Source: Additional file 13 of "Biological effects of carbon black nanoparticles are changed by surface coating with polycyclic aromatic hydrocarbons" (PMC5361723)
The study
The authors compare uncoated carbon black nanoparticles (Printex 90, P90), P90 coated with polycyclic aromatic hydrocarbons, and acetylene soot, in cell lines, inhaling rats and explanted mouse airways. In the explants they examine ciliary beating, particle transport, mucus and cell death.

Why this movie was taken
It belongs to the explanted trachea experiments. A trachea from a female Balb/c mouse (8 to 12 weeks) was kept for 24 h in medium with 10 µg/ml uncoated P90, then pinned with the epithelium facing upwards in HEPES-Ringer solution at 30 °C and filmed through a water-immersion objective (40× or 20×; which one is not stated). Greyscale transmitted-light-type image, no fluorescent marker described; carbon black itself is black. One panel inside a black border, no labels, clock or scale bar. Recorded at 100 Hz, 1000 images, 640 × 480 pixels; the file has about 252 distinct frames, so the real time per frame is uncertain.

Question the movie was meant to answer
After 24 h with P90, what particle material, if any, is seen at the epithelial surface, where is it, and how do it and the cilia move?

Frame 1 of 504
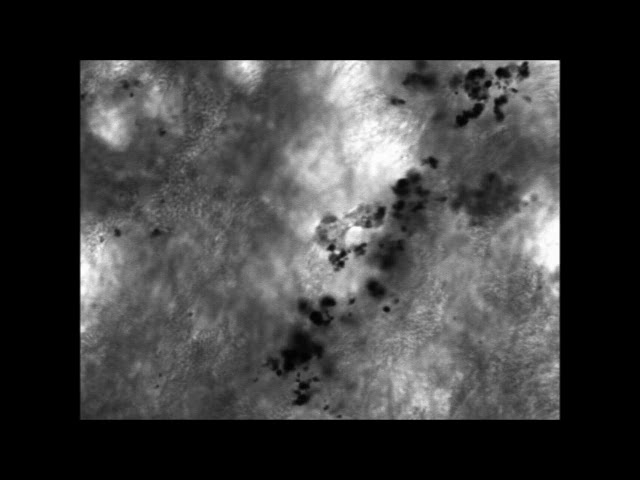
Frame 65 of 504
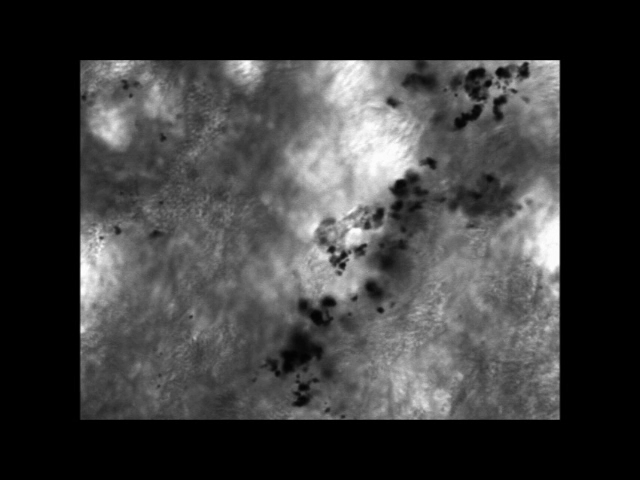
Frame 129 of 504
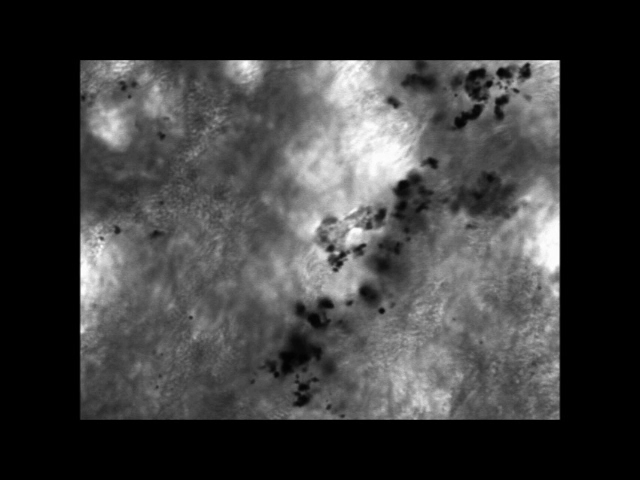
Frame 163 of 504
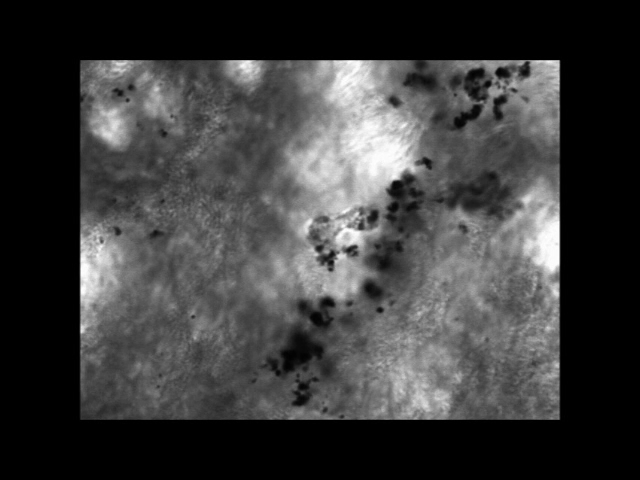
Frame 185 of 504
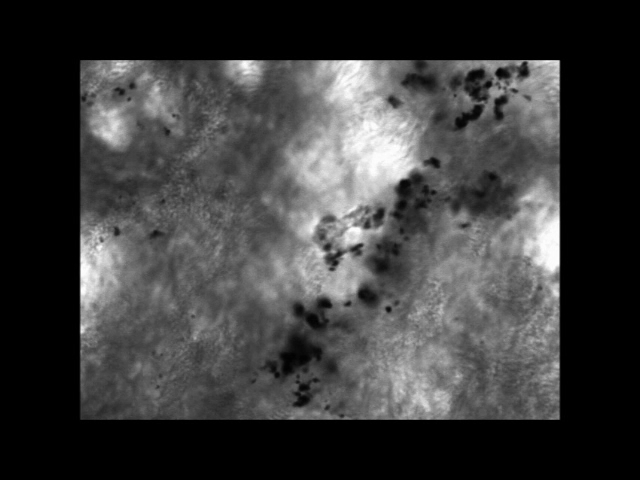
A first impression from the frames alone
Neighbouring carbon pieces beat at different, persistent rhythms without locking together. Seen: the band makes about 120 apparent out-and-back swings and the cluster about 90, and the two drift repeatedly in and out of step (together at 285, 359, 375 and 439). The round particle follows a third schedule. The ratio stays roughly 4:3 in most intervals, so neither piece entrains the other although the cluster's near edge moves partly with the band. Established: neighbouring cilia often coordinate through the fluid. Inference: separate ciliary patches drive the pieces, or different carbon load slows some cilia. Undersampling can change the apparent ratio, but it cannot make one common rhythm look like two in frames sampled at the same instants.

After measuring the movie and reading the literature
Carbon pieces keep separate rhythms but tug neighbours
On a mouse windpipe, two neighbouring soot pieces swing at different rates without locking together, though each visibly carries some of the other's movement, and the authors' own map of this field already shows the patchwork of different beat rates.

What cannot be tested comes first: there is no untreated movie, no measure of carbon load, and no image of what joins the pieces.

The observation holds for the one pair described. The band swings 122.0 times and the cluster 87.5 times in 504 distinct frames. Their phase difference runs through all values, and the named in-step frames are right. At their own dominant rhythms they are not locked (index 0.027, chance limit 0.056; two parts of one piece give 0.98-0.99). The ratio is not a steady 4:3 but moves between 1.25 and 1.57. Of 21 pairs among seven pieces, 16 are unlocked and 5 pass a locking test, some of these in close boxes with overlapping filters.

The claim of separate drive is mostly supported. The field is a mosaic of cell-sized domains with their own rates. For black carbon fragments, 15 of 22 share the rate of the carbon-free ring around them, against 4.4 by chance; without floor-level peaks it is 13 of 20. Seven fail, among them the round particle, and in the other movie only 8 of 17 match. Which moves which is inferred. Carbon load slowing cilia is not supported: bare patches span the same rates, and the paper reports faster beating with agglomerates at this dose.

A check run after my first draft went against it. The pieces are not mechanically independent. At the band's rhythm the cluster follows with coherence 0.94 on its left and 0.57 in its lower part, and at the cluster's rhythm the band follows with 0.59, all well above chance; the pattern is displacement, not shading, and is absent from the lower clump and distant pieces. So the first reader was right that the cluster moves partly with the band, and this reaches beyond its near edge. The simplest reading is a soft link, perhaps mucus, passing on part of each stroke without changing the partner's rhythm. Coherence of a top-right piece with the band, at tiny amplitude, means a fluid or optical share cannot be dismissed. The paper shows mucus structures between ciliated tufts, but not in this field.

Absolute rates stay uncertain by a factor of two, since the published map and the file disagree at these pieces.

The main fact, neighbouring pieces on patches of different rate, is already drawn in Additional file 12B for this very field. Frequency patches without global synchrony are also published in zebrafish. I found no report of linked pieces that stay unlocked, but my search was short and the case is one pair.

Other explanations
1. Undersampling splits one rhythm into two: excluded for inequality (same frames; same-piece control 0.98-0.99).
2. Harmonics of one beat: under 3%. Ratio wanders 1.25-1.57; the nearest aliased harmonic (4th of the cluster) predicts opposite drifts, seen r=+0.56 (p=0.04).
3. Carbon load sets the rate: about 5% as the main cause. Bare patches span the same range and the paper reports faster beating with agglomerates at 10 ug/ml. Load against rate untested.
4. Fully independent pieces, no coupling (my earlier reading): rejected by shared motion.
5. Shared motion from shadow or blur: unlikely (about 10%); shade explains 0.07-0.10, motion 0.71-0.75.
6. Shared motion through fluid only: about 20%; the two bare areas show no coherence with the band, but bareR shows a weak one with the cluster.
7. Frame jitter: not supported; distant pieces lack the shared rhythm.

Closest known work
PMC5361723 (source, opened): same field, same mosaic of rates. Differs: no phase or coupling analysis.
PMC9940908 (opened): zebrafish nose; stable frequency patches, a cell's cilia resemble their patch, global synchrony ruled out, human airway cells cited as agreeing (Feriani 2017, not opened). Differs: no particles, no link between patches. Nearest independent result.
PMC2654158 (opened): mouse trachea particle transport; returned passages had no patch result.
PMC5799192, PMC7242329, PMC6097603 (not opened; openings only): ciliary activity and mucus swirls, hydrodynamic alignment, chains of model cilia.
Left as possibly new: linked carbon pieces that share motion at both rhythms without locking; one pair only.

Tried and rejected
- Duplicate, looped or reordered frames: none.
- Constant 4:3 ratio: rejected.
- n:m locking: at chance apart from marginal 1:1 and 7:10 with broad filters; 1:1 vanished with narrow filters.
- 'No coupling': my first conclusion, overturned by; narrow filters around different rhythms cannot detect shared motion.
- Loose dark-object threshold (50 of 66): includes shading, replaced by a check.
- Frame-rate calibration from published maps: failed; some patches fit 50 Hz, others 100 Hz.
- Background at 0.32 cycles/frame in empty areas: not assigned.

